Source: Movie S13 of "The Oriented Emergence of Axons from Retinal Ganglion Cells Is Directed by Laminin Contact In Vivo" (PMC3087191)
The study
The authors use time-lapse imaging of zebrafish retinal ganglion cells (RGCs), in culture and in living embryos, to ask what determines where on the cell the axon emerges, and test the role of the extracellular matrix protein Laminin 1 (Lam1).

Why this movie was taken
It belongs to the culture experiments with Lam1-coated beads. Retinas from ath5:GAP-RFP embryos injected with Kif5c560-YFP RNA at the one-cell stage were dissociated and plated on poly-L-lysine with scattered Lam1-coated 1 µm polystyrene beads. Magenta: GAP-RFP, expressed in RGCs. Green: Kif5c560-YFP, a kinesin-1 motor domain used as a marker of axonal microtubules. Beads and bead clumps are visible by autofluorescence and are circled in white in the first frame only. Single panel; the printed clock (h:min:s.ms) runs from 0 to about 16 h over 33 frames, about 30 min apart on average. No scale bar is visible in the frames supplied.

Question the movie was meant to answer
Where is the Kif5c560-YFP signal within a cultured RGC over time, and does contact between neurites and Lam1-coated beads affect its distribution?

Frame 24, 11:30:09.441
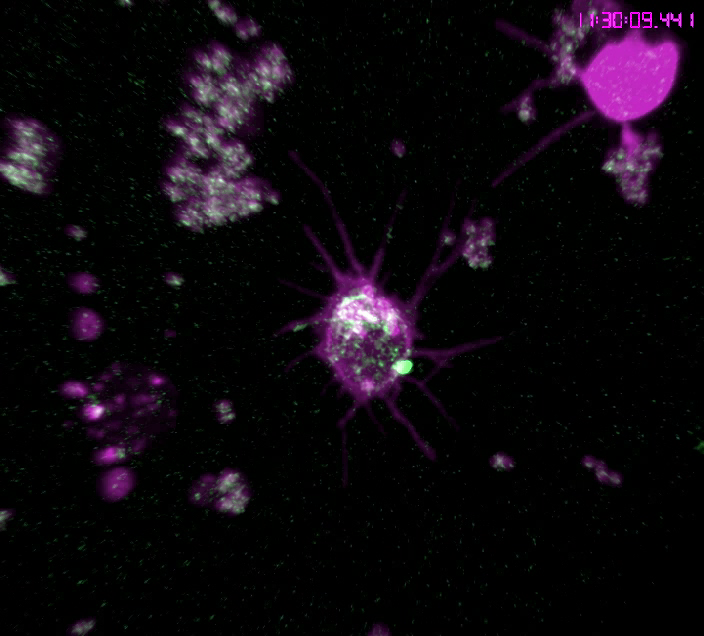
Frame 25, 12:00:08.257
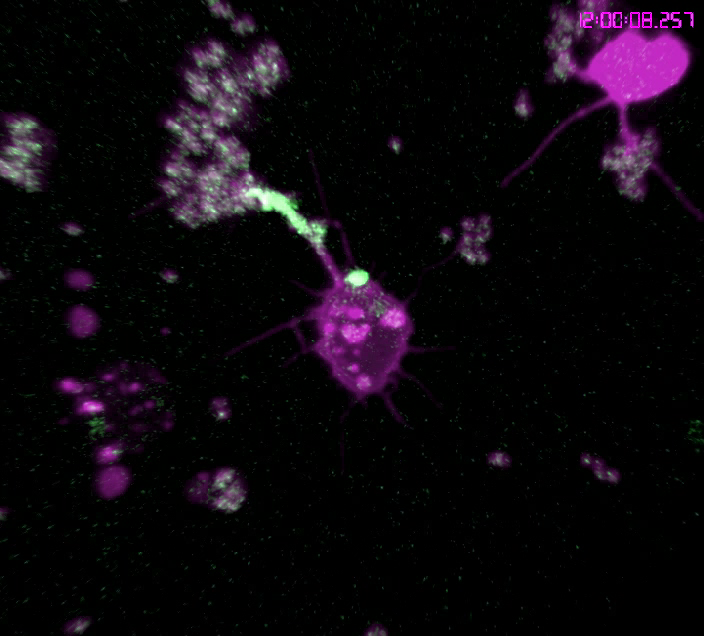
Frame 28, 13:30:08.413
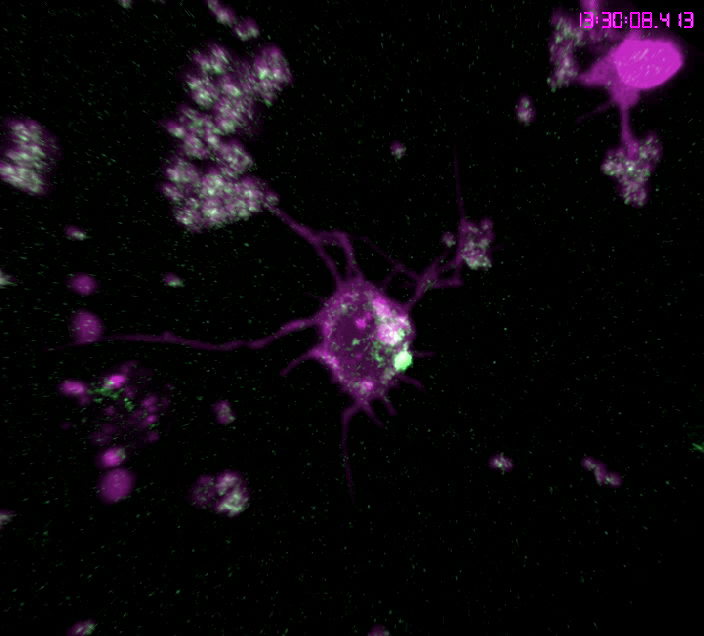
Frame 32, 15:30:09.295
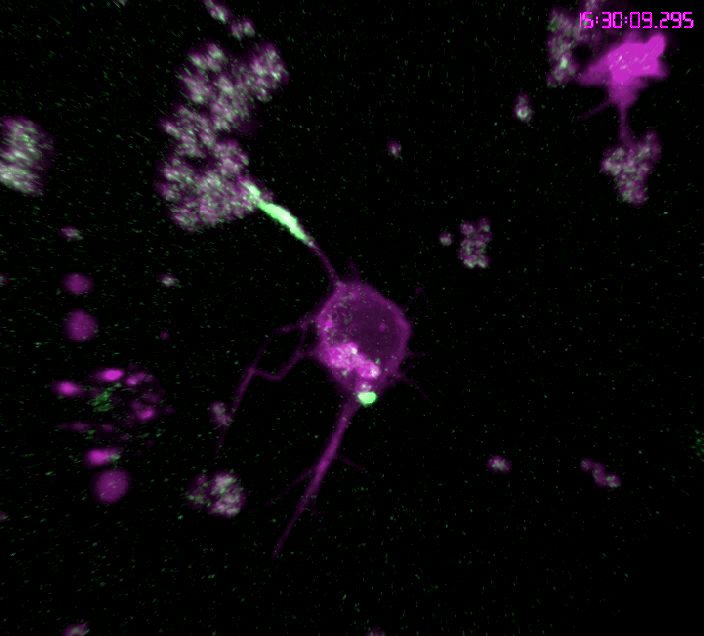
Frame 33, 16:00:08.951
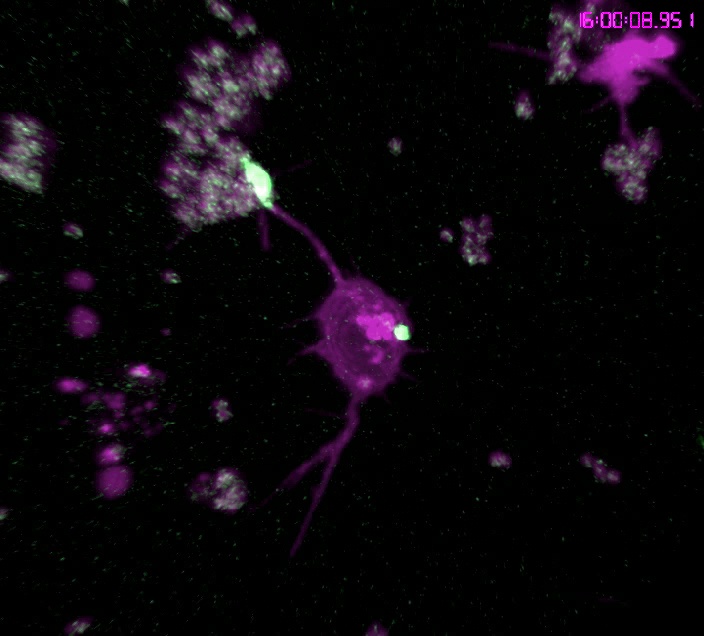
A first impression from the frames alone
Both fillings of the clump neurite follow the same slow sequence: an outer-half block with an empty near shaft, then a packed tip. At 12:00 and again at 15:30 the motor fills the outer half of the shaft with a fairly abrupt inner boundary. One frame later (12:30, 16:00) it is compacted at the tip. Kinesin-1 is known to walk at roughly a micrometre per second or somewhat less, so it should cross a neurite of one to two soma diameters in about a minute, not half an hour. The slow step is therefore probably not walking. It may be movement of a microtubule bundle or of a boundary in microtubule stability or modification, with the motor marking that domain.

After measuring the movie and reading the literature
Axon marker moves outward, shortening at laminin beads
Twice in one branch of one cultured zebrafish nerve cell, a motor protein that marks future axons filled the outer part of the branch and half an hour later lay farther out and shorter, but this was not a rule elsewhere, and a similar shortening had already been measured by the authors in live embryos.

Kinesin-1's active motor domain visits neurites in turn before an axon is chosen. In this cell, which touches two clumps of laminin beads, the motor fills the big-clump neurite twice. Do both fillings pass from an outer-half block to a packed tip?

Partly. In 2 of 2 fillings the motor occupies the outer part of the neurite, and one frame later its rear edge lies about 50 px (about 4 um) farther from the soma. The front advances too, by 40 and 25 px, so the domain moves outward while shortening by 21% and 34%. Its area does not fall in the second pair. 'Packed tip' suits frame 33; frame 26 is still a spindle over the outer half. The inner edge is abrupt in frame 32 but graded in frame 25. Clipping prevents any statement about density.

It is not a rule. Of four long motor objects in this movie followed to the next frame, two take this step and two are gone. In Movie S15, on laminin islands, about 6 of 14 take it, and others lengthen, vanish or fall back. In plain-culture Movie S1, none of six clearly does and one is ambiguous. These links were made by hand. Whether laminin is needed cannot be tested: no BSA-bead movie with this motor is available.

The cause is untested, since there is no actin or microtubule label and frames are 30 min apart. The first reader is right that walking near 1 um/s cannot pace a change lasting tens of minutes, but half an hour is the sampling interval, not a measured duration. Nor is the puzzle new. Winans and colleagues posed it, with motors at about 50 um/min and waves at 2-3 um/min, and showed the same motor fragment advancing with actin waves and accumulating in the growth cone. I rank a stalled wave first (about 0.45). Separate visits (0.25) and bodily microtubule movement (0.2) remain open. For the latter, Burute and colleagues tie slow forward movement of a microtubule-bound protein to motor entry; Schelski and Bradke found forward patches in only 1.8% of neurites.

The source paper plots the like change in vivo: span falls from 10.6 to 6.1 um after basal contact. Fig 7B shows this very cell, making the movie S14, at hourly steps that omit frames 26 and 32. What is left as new is two unplotted frame pairs in one neurite.

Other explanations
1. Separate fast visits or redistribution sampled at a similar phase; about 0.25. For: 2 events only; 2 of 4 long objects in this movie were gone a frame later; reversed order in S15. Against: both times the motor stays outward in consecutive frames with the soma nearly clear.
2. Collective microtubule-array movement (first reader); about 0.2. For: Burute 2022 reports collective motion of microtubule-bound TRIM46 at 0.04-0.3 um/min, anterograde motion going with Kinesin-1 entry; the net rear-edge shift, about 0.1 um/min, falls in that range, and front and rear both advance. Against: that rate is only displacement over one interval; Schelski & Bradke find retrograde flow of about 0.53 um/min, anterograde patches in only 1.8% of neurites, and no flow difference in motor-filled neurites before axon formation; shortening is not expected of a rigid bundle.
3. A boundary in microtubule stability or modification; about 0.05 as sole cause. No marker.
4. Display or overlap artefact as the main cause; about 0.05. Clipping and bead glow limit density, less so position; drift is small.

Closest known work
NEAREST: PMC3087191 (source, opened): same construct and cell type; long span then tip on basal contact, quantified in vivo. Differs: in vivo, no rear-edge tracking in bead culture.
PMC4805541 Winans 2016 (opened, passages): motor fragment pulses travel with actin waves to the growth cone; the gap between motor speed and wave advance is posed and tested with jasplakinolide. Differs: no laminin beads; has an actin label and 5-min sampling.
PMC9635826 Burute 2022 (opened, passages): Kinesin-1 entry and exit tied to microtubule network movement using photoactivated tubulin. Differs: no domain inner edge at laminin contact in the passages read.
PMC9635824 Schelski & Bradke 2022 (opened, passages): photoconverted tubulin with caKIF5C; flow not different in motor-filled neurites before axon formation.
PMC13538037 (2026; title and abstract opening only, not opened): cytoskeletal oscillator for polarity.
LEFT AS NEW: only the two unplotted frame pairs in one neurite of this cell.

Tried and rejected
Bleaching or focus as the cause of near-shaft emptiness: the shaft keeps its red signal while green/red falls to the bleed-through level. Drift: rejected. Total motor or packing density: abandoned, 33-57% of block pixels clipped and gamma adjusted. Pure compaction: not supported, the front advances too and area is unchanged in the second pair. A general block-then-tip sequence: rejected by counts (2 of 4, about 6 of 14, 0-1 of 6). The a check soma segmentation merged with beads in frame 25 and was not used.

